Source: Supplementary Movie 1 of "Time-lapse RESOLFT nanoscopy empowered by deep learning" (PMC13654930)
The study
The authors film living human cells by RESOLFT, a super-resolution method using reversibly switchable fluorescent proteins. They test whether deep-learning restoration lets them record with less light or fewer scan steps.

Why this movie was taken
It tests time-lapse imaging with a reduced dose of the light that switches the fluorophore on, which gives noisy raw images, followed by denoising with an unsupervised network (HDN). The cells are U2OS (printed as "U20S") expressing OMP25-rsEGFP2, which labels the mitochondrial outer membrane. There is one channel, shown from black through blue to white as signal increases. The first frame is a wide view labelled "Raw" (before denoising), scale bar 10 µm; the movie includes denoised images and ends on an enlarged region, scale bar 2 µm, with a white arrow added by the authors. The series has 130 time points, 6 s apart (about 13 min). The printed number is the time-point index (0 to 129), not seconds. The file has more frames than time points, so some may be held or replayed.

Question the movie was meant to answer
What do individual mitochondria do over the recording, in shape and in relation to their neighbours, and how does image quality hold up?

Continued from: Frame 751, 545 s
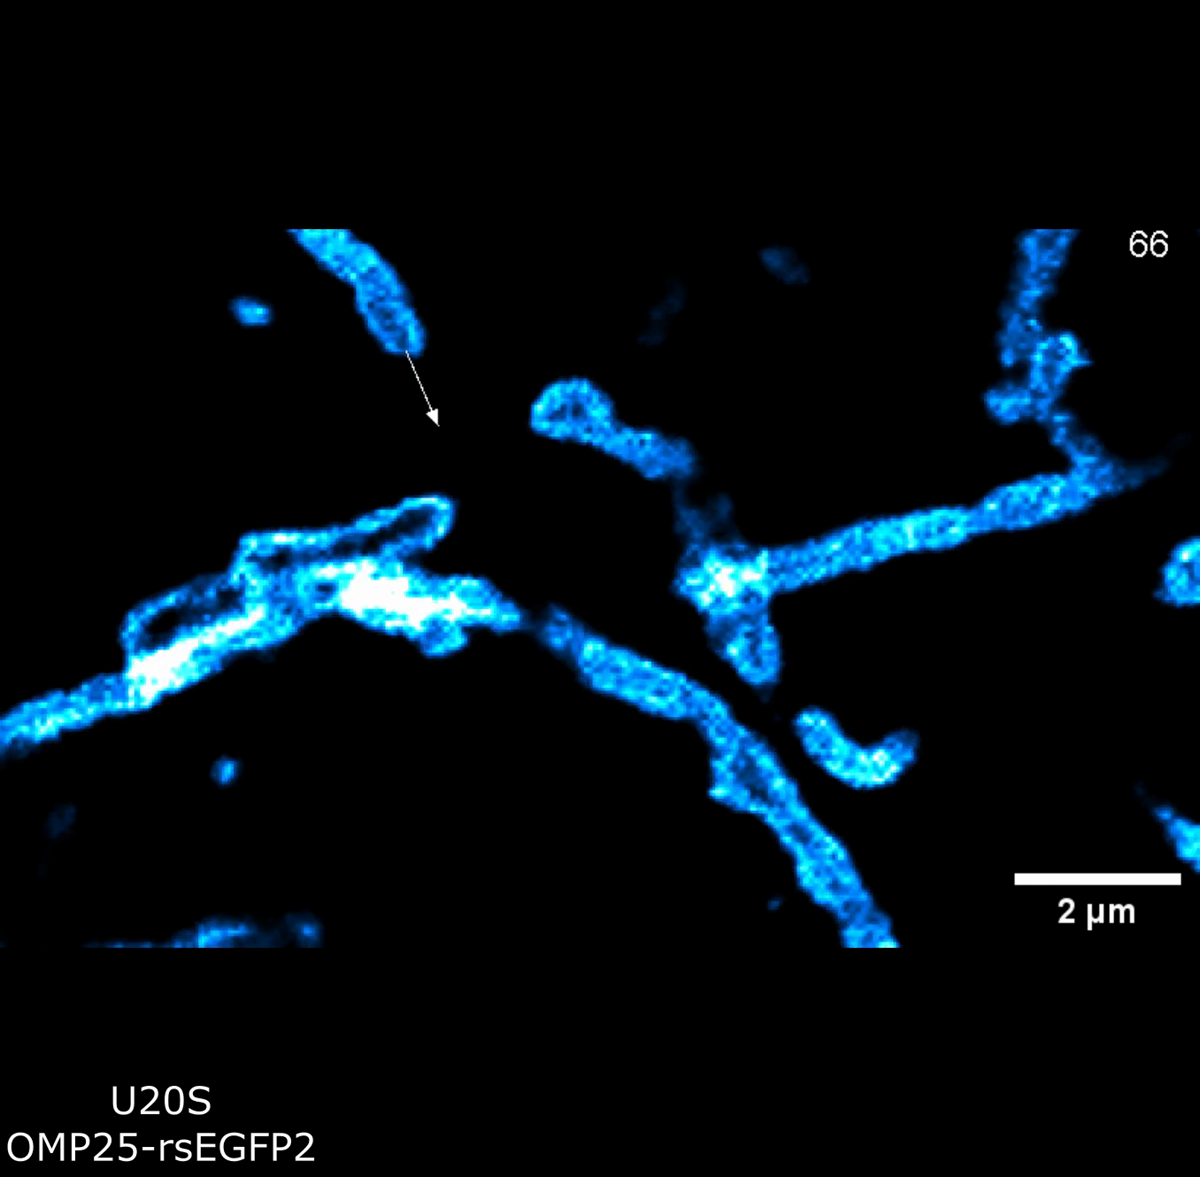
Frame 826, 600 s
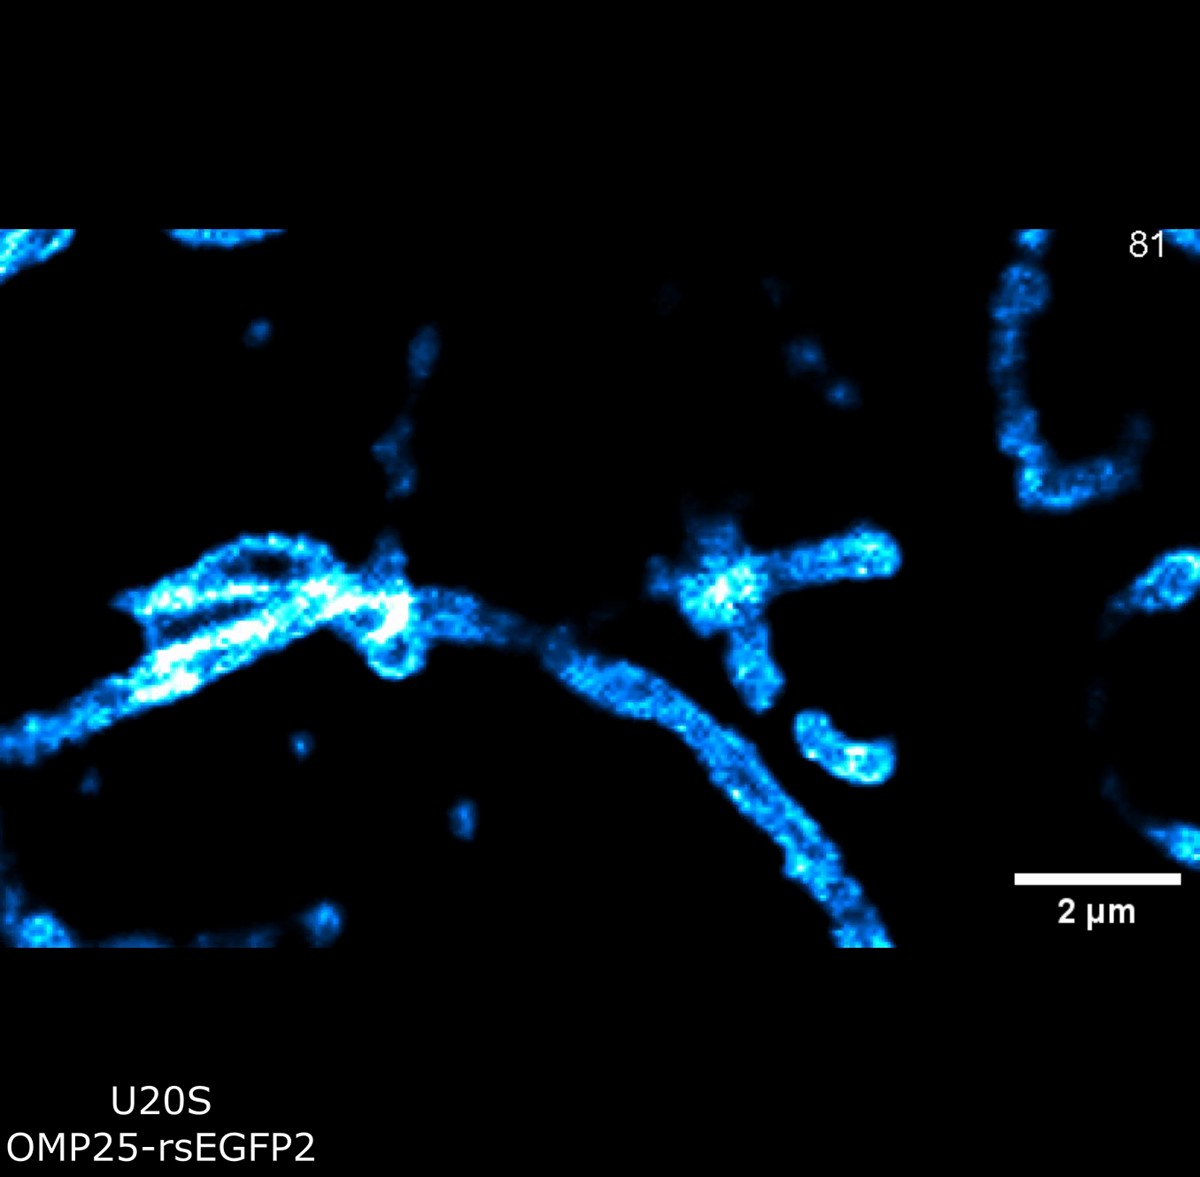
The tubule that has bridged the rod above the hook and the star-shaped mitochondrion since about time point 37 now divides. A sharp waist, the site of the new arrow, is visible from about 67 and persists through 78, over a minute. It breaks between 78 and 79: within that 6 s step the rod is left with a blunt, rounded arm and the star's remainder with a pointed tip 0.8 µm away, about 1.5 µm by 80 as the remainder draws back into a bent tubule. Long constriction followed by abrupt separation in a focused tubule is the most convincing fission so far. DRP1 (unlabelled) probably squeezed the waist, and the pointed tip hints at tension, perhaps from motors.

By contrast, the long nuclear-rim mitochondrion's neck opens at 69 and 74 but is spanned again at 71-73 and from 75 on, so neither gap was a completed division; constriction alone does not commit a mitochondrion to divide. The rod's lower arm also meets the small hook at 75-76 and leaves it by 77.

The finger's inner stump shortens into the cluster, while its outer piece fades by 71, through retraction or loss of focus. A faint tubule joins the stump at 74, thins to a thread at 75-76, is apart by 79 and breaks into dim beads by 81.

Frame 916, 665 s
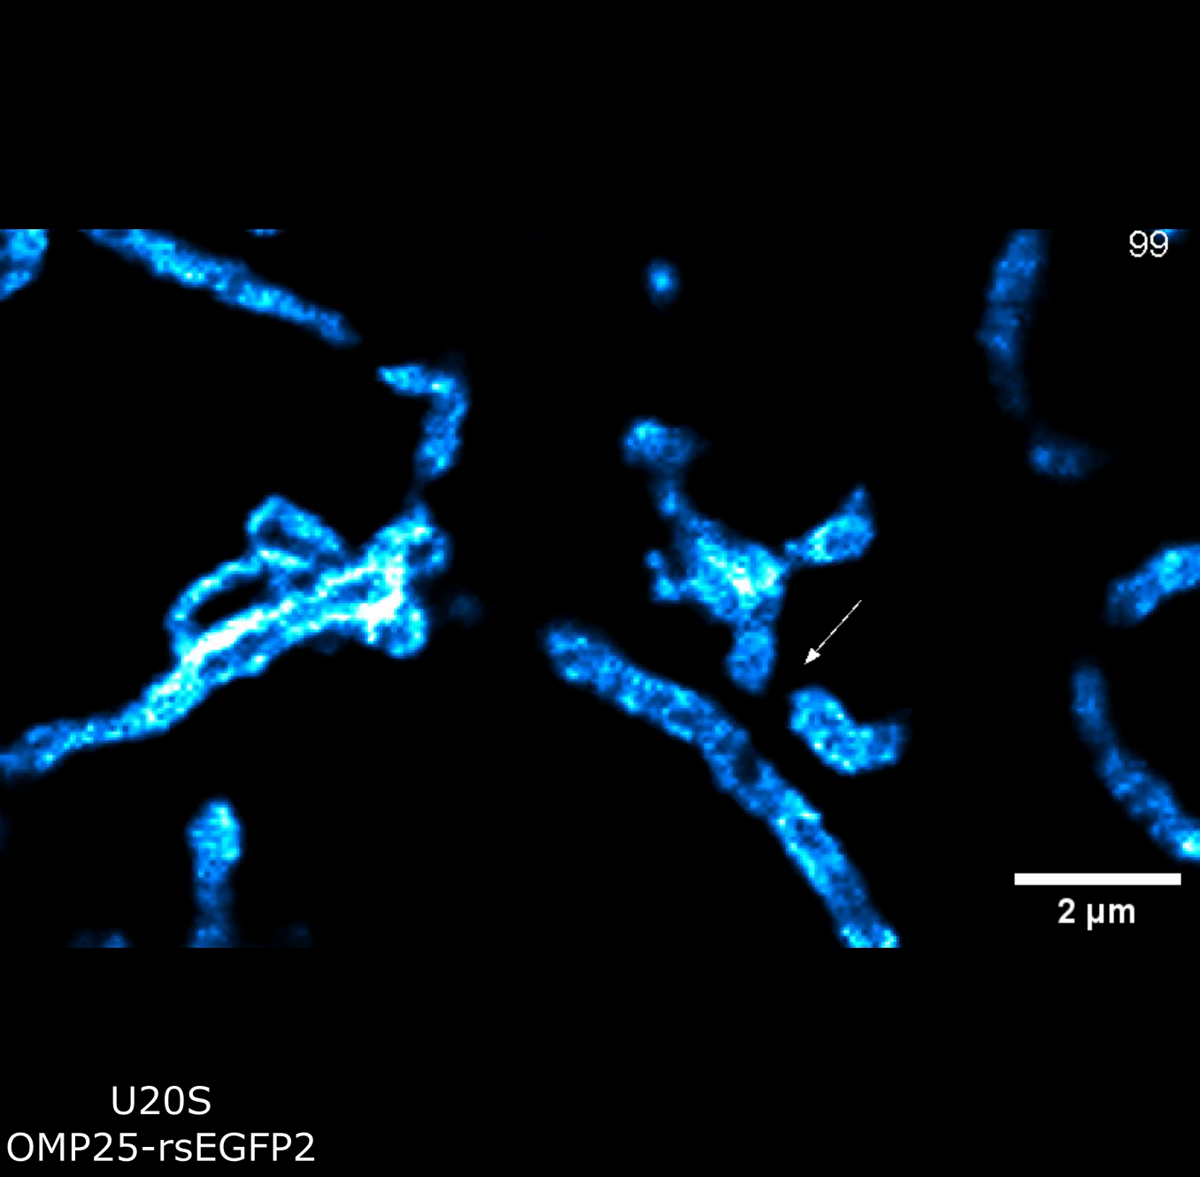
The long nuclear-rim mitochondrion and the cluster keep parting and meeting. Their neck fills out at time point 84, is almost gone at 87-88, returns as a thread, opens at 92, is a thin tube at 93, opens at 95-96, is spanned again at 97, and at 99 about 1.5 µm separates a blunt end from the cluster, leaving only a faint speck. Recurrent separation within one or two steps fits repeated contact or a thin tether slipping out of focus as well as DRP1-driven fission followed by refusion. The gap at 99 is the widest yet, but only lasting separation would show division.

The cluster's other trunk also pinches, around 94-97, and is full again by 99. The cluster's arched strand has meanwhile folded into two hollow loops, and a bent tubule above meets it by a thin thread, possibly a new partner.

The branched mitochondrion extends a knobbed arm and pinches at the base of its blunt arm, a fission candidate. At the arrow, its lower arm and the small curved mitochondrion mostly stay a few tenths of a micrometre apart, though faint signal briefly joins them at 94; that could be touch or blur, and it is no evidence of fusion.

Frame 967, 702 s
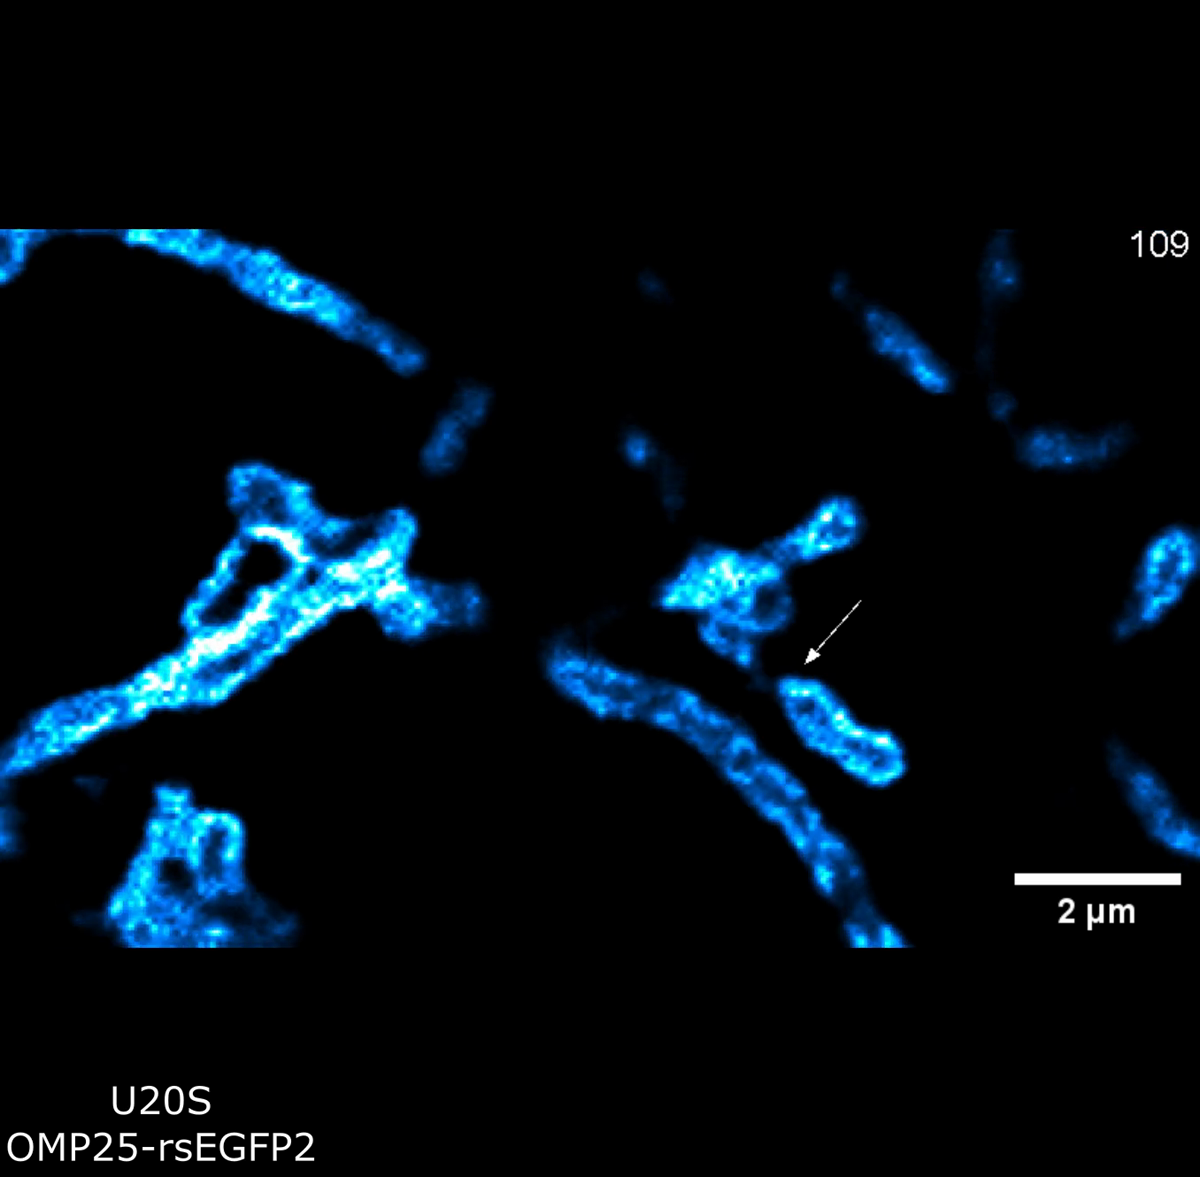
The two mitochondria at the arrow meet again, more strongly than in their earlier touches, but still briefly. The branched mitochondrion's lower arm stays essentially apart through 104, joins its small neighbour through a bright, narrow bridge at 105-106, thins to a contact at 107 and is separate by 108, with at most a faint trace at 109. This fits transient "kiss-and-run" fusion, but without a matrix marker, simple touching remains possible. The arm then curls into small rings. The neck on the blunt arm refills, so that fission candidate fails.

The cluster also loses a partner. The bent tubule links it to the long tubule above at 100-101, lets go of that tubule at 102-103 and meets it again at 104-106. Its neck to the cluster draws thin by 107, and by 109 it is a free, dim fragment: fission at both ends, or partial loss of focus.

The cluster and the long nuclear-rim mitochondrion stay parted for most of this interval. A thin process reaches back from 101 and nearly spans the gap at 107, then shortens into a stub by 109. It is probably a motor-pulled extension or a residual tether.

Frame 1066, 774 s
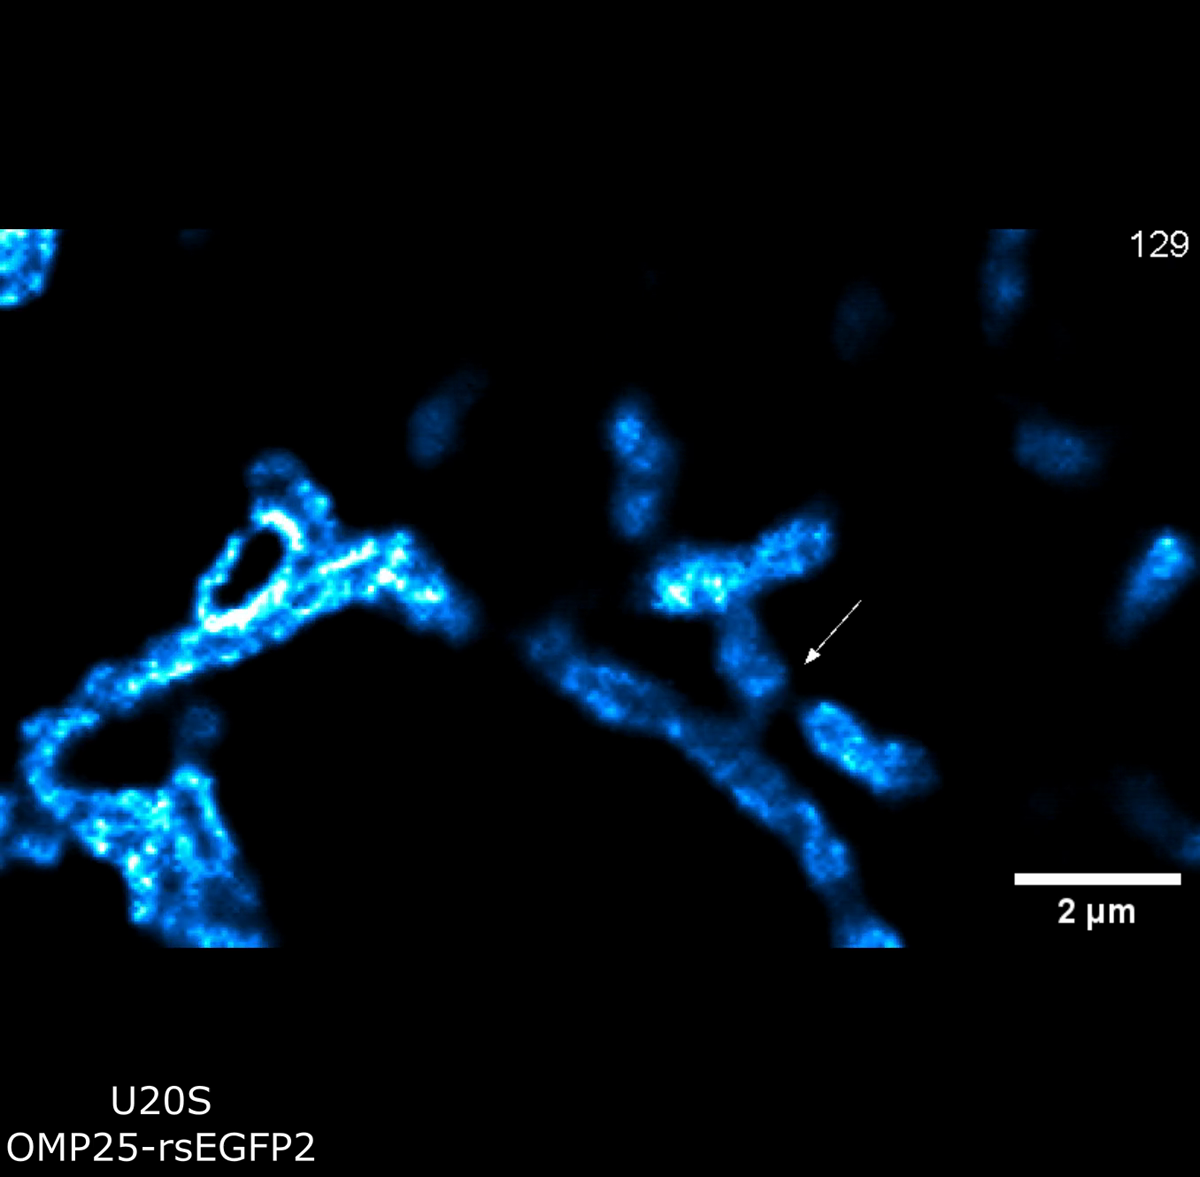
The mitochondria keep trading partners to the last time point. The long nuclear-rim mitochondrion and the cluster are bridged again at 110, around 115-116 and at 127, with gaps between, and are open by about 0.6 µm at 129. Their partings are therefore reversible: repeated contact, or a tether too thin or too far out of focus to be seen all the time.

At the arrow, the lower arm uncurls and meets its small neighbour at about 112, and a weak, fluctuating link holds them until about 124, over a minute and their longest contact yet. It never fills to tubule width, so lasting fusion is not shown; by 129 they are apart, and faint signal joins the arm to the long mitochondrion instead. The free fragment above also touches the cluster by a neck at 125, then leaves. In the final step the cluster's trunk bends sharply into the mass below, through fusion or overlap.

The upper tubule swings away by 112, covering about 4 µm in 18 s, probably motor-pulled. Membrane edges stay resolved in the cluster, while the branched mitochondrion is about a quarter dimmer than at its brightest and blurs, perhaps from focus drift or bleaching, so its last contacts are less certain. The network remains tubular, without wholesale fragmentation.

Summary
Mitochondria in this U2OS cell form a motile tubular network, which mammalian cells remodel through motor transport, mitofusin/OPA1 fusion and DRP1 fission. OMP25-rsEGFP2 reports only outer-membrane shape, so these molecular roles are inferred. Times below come from the printed index (6 s per step).

By time point 11 (66 s), a tubule had crossed to the nuclear rim, probably pulled along microtubules; it parted by 18 (108 s). Also at 11, the long nuclear-rim mitochondrion joined its curved tail, while a side branch it had shed was a free rod that docked on the cluster around 21-22 (126-132 s). From 30 to 36 (180-216 s), a hollow loop relaxed into a finger, which reached a neighbour by 39 (234 s), then lost it. The finger broke at about 57 (342 s), rejoined at 58-59 and around 63, and parted from 64 (384 s). A second mitochondrion extended a process to the star-shaped one by 37 (222 s). This bridge became a full tubule, showed a waist from about 67 (402 s) and broke between 78 and 79 (468-474 s). The long nuclear-rim mitochondrion parted from its cluster and met it again many times from 58 onward, and was open at 129 (774 s). The mitochondria visible at the end remained mostly tubular.

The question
Partly answered. Mitochondria extend, bend, constrict and repeatedly exchange neighbours. The best fission candidate is the bridge cut between 78 and 79, which did not rejoin. The best fusion candidates are that bridge forming at 37-49 and the tail joining at 11, both of which filled to tubule width. The pair at the final arrow touch several times (38-39, 75-76, faintly 94, 105-107 and about 112-124) without lasting union. Without a matrix marker or depth information, fusion and fission remain inferences, and gaps lasting only a step or two proved unreliable.

Denoising keeps individual mitochondria followable to 129, and the loop and the star's hole are present in raw time point 30. However, it can erase faint links, as at time point 0, and the branched mitochondrion ends about a quarter dimmer and blurrier. The movie shows raw data only at 0 and 30, so raw quality over time is untested.

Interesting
Hollow outlines come and go. The first loop formed as a stalked tubule shortened and its walls spread (18-21), and it closed by 36; the finger's dark space closed by 52; a bright-walled ring sits in the cluster at 129. These may be transient local swellings, perhaps physiological or light-induced, or tubules curled into rings. I favour swelling for the first loop only, with moderate confidence. Volumetric imaging with a matrix marker would separate these, and varying the light dose would test photodamage.

Constriction has different outcomes. The bridge's waist ended in abrupt separation, whereas the long mitochondrion's neck narrowed, vanished and refilled repeatedly. Narrowing may need a further step to commit to division, or a thin tether may persist out of focus. I am fairly sure of the shapes but not the mechanism. Imaging DRP1 and ER together, with DRP1 knockdown, would test it.

The finger's ends and the pair at the final arrow go back and forth. In HeLa cells, fusion-then-fission and fission-then-fusion pairs are both common (PMC3359327); a persistent tether or chance proximity could look the same, and my confidence is low. In the authors' 2 Hz companion movie, thin processes lengthen and shorten within seconds, so 6 s sampling probably misses contacts. Photoactivating a matrix protein in one partner would reveal exchange, and mitofusin loss would test dependence.

